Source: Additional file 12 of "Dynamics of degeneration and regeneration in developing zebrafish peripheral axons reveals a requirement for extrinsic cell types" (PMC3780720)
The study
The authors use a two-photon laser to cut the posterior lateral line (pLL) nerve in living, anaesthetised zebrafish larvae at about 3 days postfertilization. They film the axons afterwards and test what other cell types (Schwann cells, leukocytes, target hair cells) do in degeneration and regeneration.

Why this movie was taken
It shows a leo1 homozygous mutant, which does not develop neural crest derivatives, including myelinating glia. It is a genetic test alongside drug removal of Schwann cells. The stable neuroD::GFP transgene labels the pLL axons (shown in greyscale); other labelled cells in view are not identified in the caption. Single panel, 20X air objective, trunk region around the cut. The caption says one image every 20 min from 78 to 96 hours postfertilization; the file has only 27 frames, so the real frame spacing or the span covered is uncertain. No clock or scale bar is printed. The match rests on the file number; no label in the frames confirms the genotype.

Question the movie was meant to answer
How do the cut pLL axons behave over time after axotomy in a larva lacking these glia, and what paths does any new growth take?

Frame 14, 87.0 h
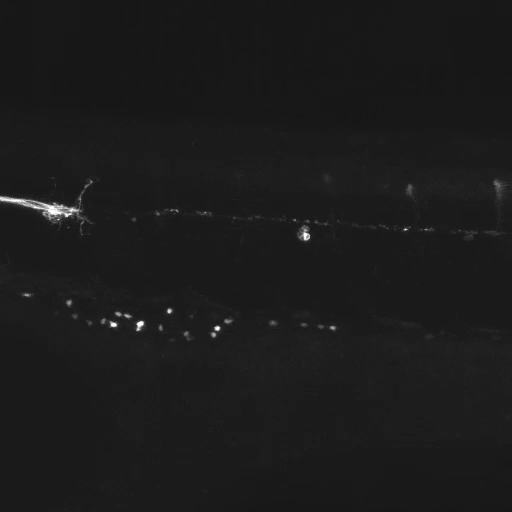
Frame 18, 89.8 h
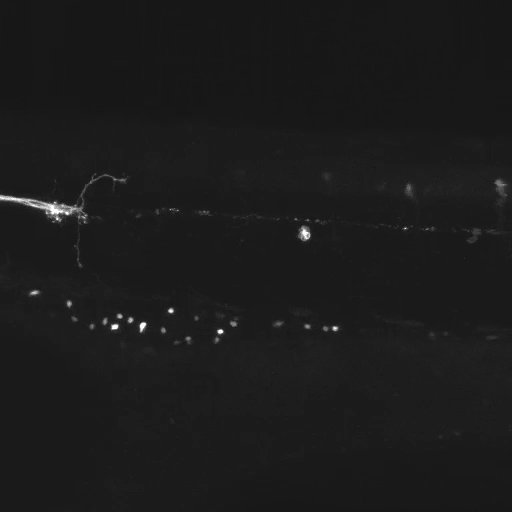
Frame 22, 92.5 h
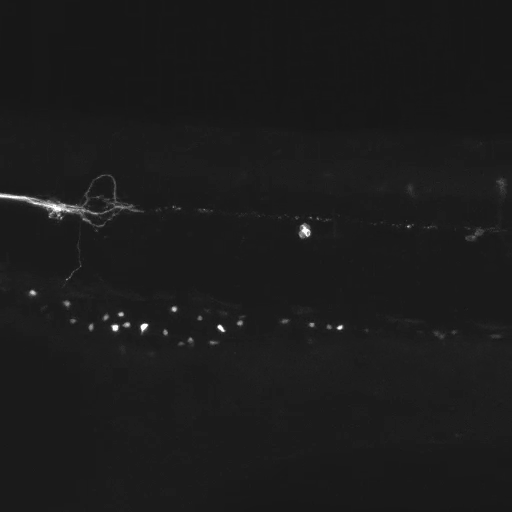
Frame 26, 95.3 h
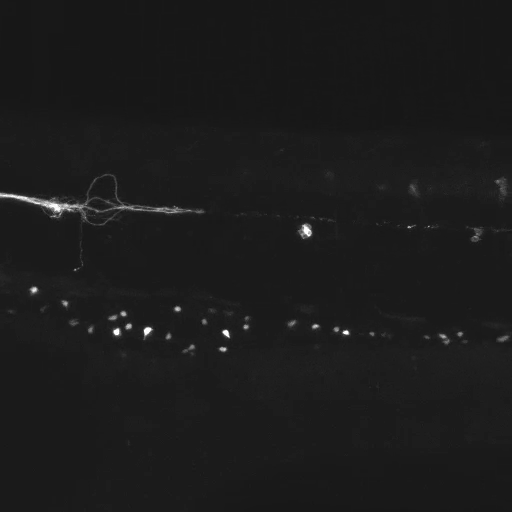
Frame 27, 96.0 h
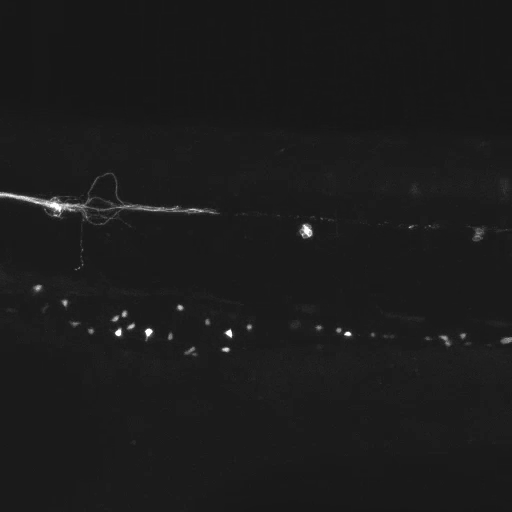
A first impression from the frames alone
A misrouted axon process rejoins the nerve path through a side branch instead of turning its tip. Frames: the dorsal process arches tailward above the nerve; by 90.5 h a branch drops from the arch toward nerve level while the original tailward tip is still present. The branch meets other new axons at 91.2 h, and the original tip shortens and disappears by about 92.5 h. The detour then persists as a loop. Inference: correction occurs by branch selection, with stabilization of the branch that finds the path and pruning of the other. If the arch holds several axons, one axon's growth cone may simply have turned while another's retracted.

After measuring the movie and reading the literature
Stray nerve fibre forks, and one arm rejoins
In one fish, which the paper's own figure labels copper-treated rather than glia-less, a stray regrowing nerve process forked; the arm that reached the nerve path stayed as a loop while the other shrank away, but whether both arms belonged to one fibre is unknown.

What cannot be settled comes first. The label marks many axons, so it is not shown that one axon made both arms, and the spacing of frames is too coarse to order contact and retraction. No mechanism was tested.

What is seen is clear. After the cut, one process leaves the stump dorsally and bends tailward. In frame 17 its visible end already bends down; in frame 18 the same point carries two arms, a bright tailward one and a thin descending one. Over frames 18 to 22 the tailward arm measures 13, 24, 14, 2 and 0 px, while the descending arm rises from 34 to 57, 76, 85 and 83 grey levels and meets stump axons in frame 20. The detour remains as a loop. The first reader's facts hold, except that the descending arm is not a late side branch: a forking tip is the better description.

Of four clear forks that I picked out in two movies, three lost the off-path arm: this one, a smaller ventral one here (frames 20-23), and the second fork of a returning process in the file S8.mov. The fourth, the first fork in S8.mov, kept both arms to the end. In the main movie a short nerve-ward twig was lost in frame 17, the long ventral process was never corrected, and a new stray twig is present at the end. Selection of the arm on the path is therefore suggested, not shown. S11.mov, S1.mov and S13.mov show no comparable detour.

The arch has two roots at the stump, and the lower stem's cross-section roughly halves after the arm is lost, as if one of two axons had gone. The unforked ventral process dims by a similar fraction, so this does not decide. A two-axon account remains at about 35%.

The source paper changes the setting. Figure 6E is this larva at the movie's end, loop arrowed, labelled Copper, and several supplementary files carry other files' captions. The movie is most likely the copper experiment, not the leo1 mutant, and says nothing secure about missing glia. The paper reports that such axons stray and rejoin the path; only the fork and loss of one arm are left unreported in the passages read.

Retraction of mistargeted regenerating axons, exploration and retraction in this nerve, and split or redirected growth cones are known. This is a new example of a known kind. The mislabelled file may be the more useful finding.

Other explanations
1. Two fasciculated axons, one turning down, the other going tailward and retracting (about 35%). For: two roots at the base; lower-stem cross-section falls from 147-170 to 72-103. Against: the unforked ventral process dims by a similar fraction, so the fall is not specific; the lost arm withdraws just to the fork. Not excluded.

2. Simple turning of the growth cone, with a transient tailward sprout (about 7%). For: the downward bend is visible first, in frame 17. Against: in frame 18 the tailward arm is brighter and broader.

3. Projection, focus or compression artefact (below 3%). Against: opposite, gradual changes in adjacent arms, stable background.

4. The downward limb grew up from the stump axons (below 3%). Against: its free end is seen descending before contact.

5. Random arm loss with no selection for the path: an alternative reading within the first explanation. 3 of 4 selected forks cannot exclude it, and the nerve-ward twig lost in frame 17 supports it.

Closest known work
Nearest: PMC3780720 (source; opened), the same larva, reporting detour and rejoining. Left as new: only the fork and the loss of one arm in this larva.

PMC10464982 (opened): selective retraction of mistargeted regenerating fin motor axons (37.8% of mistargeted fascicle length lost, 30-48 h); same principle, different nerve, fascicles rather than two arms of one process.

PMC4214607 (opened): pLL axons without Schwann cells explore with growth and retraction outside the path; no choice between arms in the passages read.

PMC2278142 (opened): stray embryonic nucMLF growth cones retract and redirect; split growth cones in laminin mutants. Development.

PMC3549987 (opened): growth-cone bifurcation in developing zebrafish motor axons, as normal branching.

PMC4457030 (opened): misrouting without Schwann cells. PMC12848573 (opened): aberrant branching in col18a1a mutants.

PMC3911915 (search opening only): outgrowth of a branch is often accompanied by withdrawal of sister branches.

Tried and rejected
Axon number from stem brightness: lower-stem cross-section roughly halves, but so does the unforked ventral process, so it does not decide. First neuromast window was misplaced and returned zeros; repeated correctly. Reading the event as typical of glia loss: rejected because of Figure 6E. 'Late side branch from an older tip': rejected, frame 17 shows the downward bend. 'Pruning always follows': rejected, S8.mov keeps its first wrong tip and the ventral process here persists. Clock: the leading front moves 15 px per frame in frames 23-27; assuming about 1 um per px, 40 min per frame gives about 0.4 um/min and 20 min about 0.75, so 40 min fits the paper's roughly 0.5 better (inference).

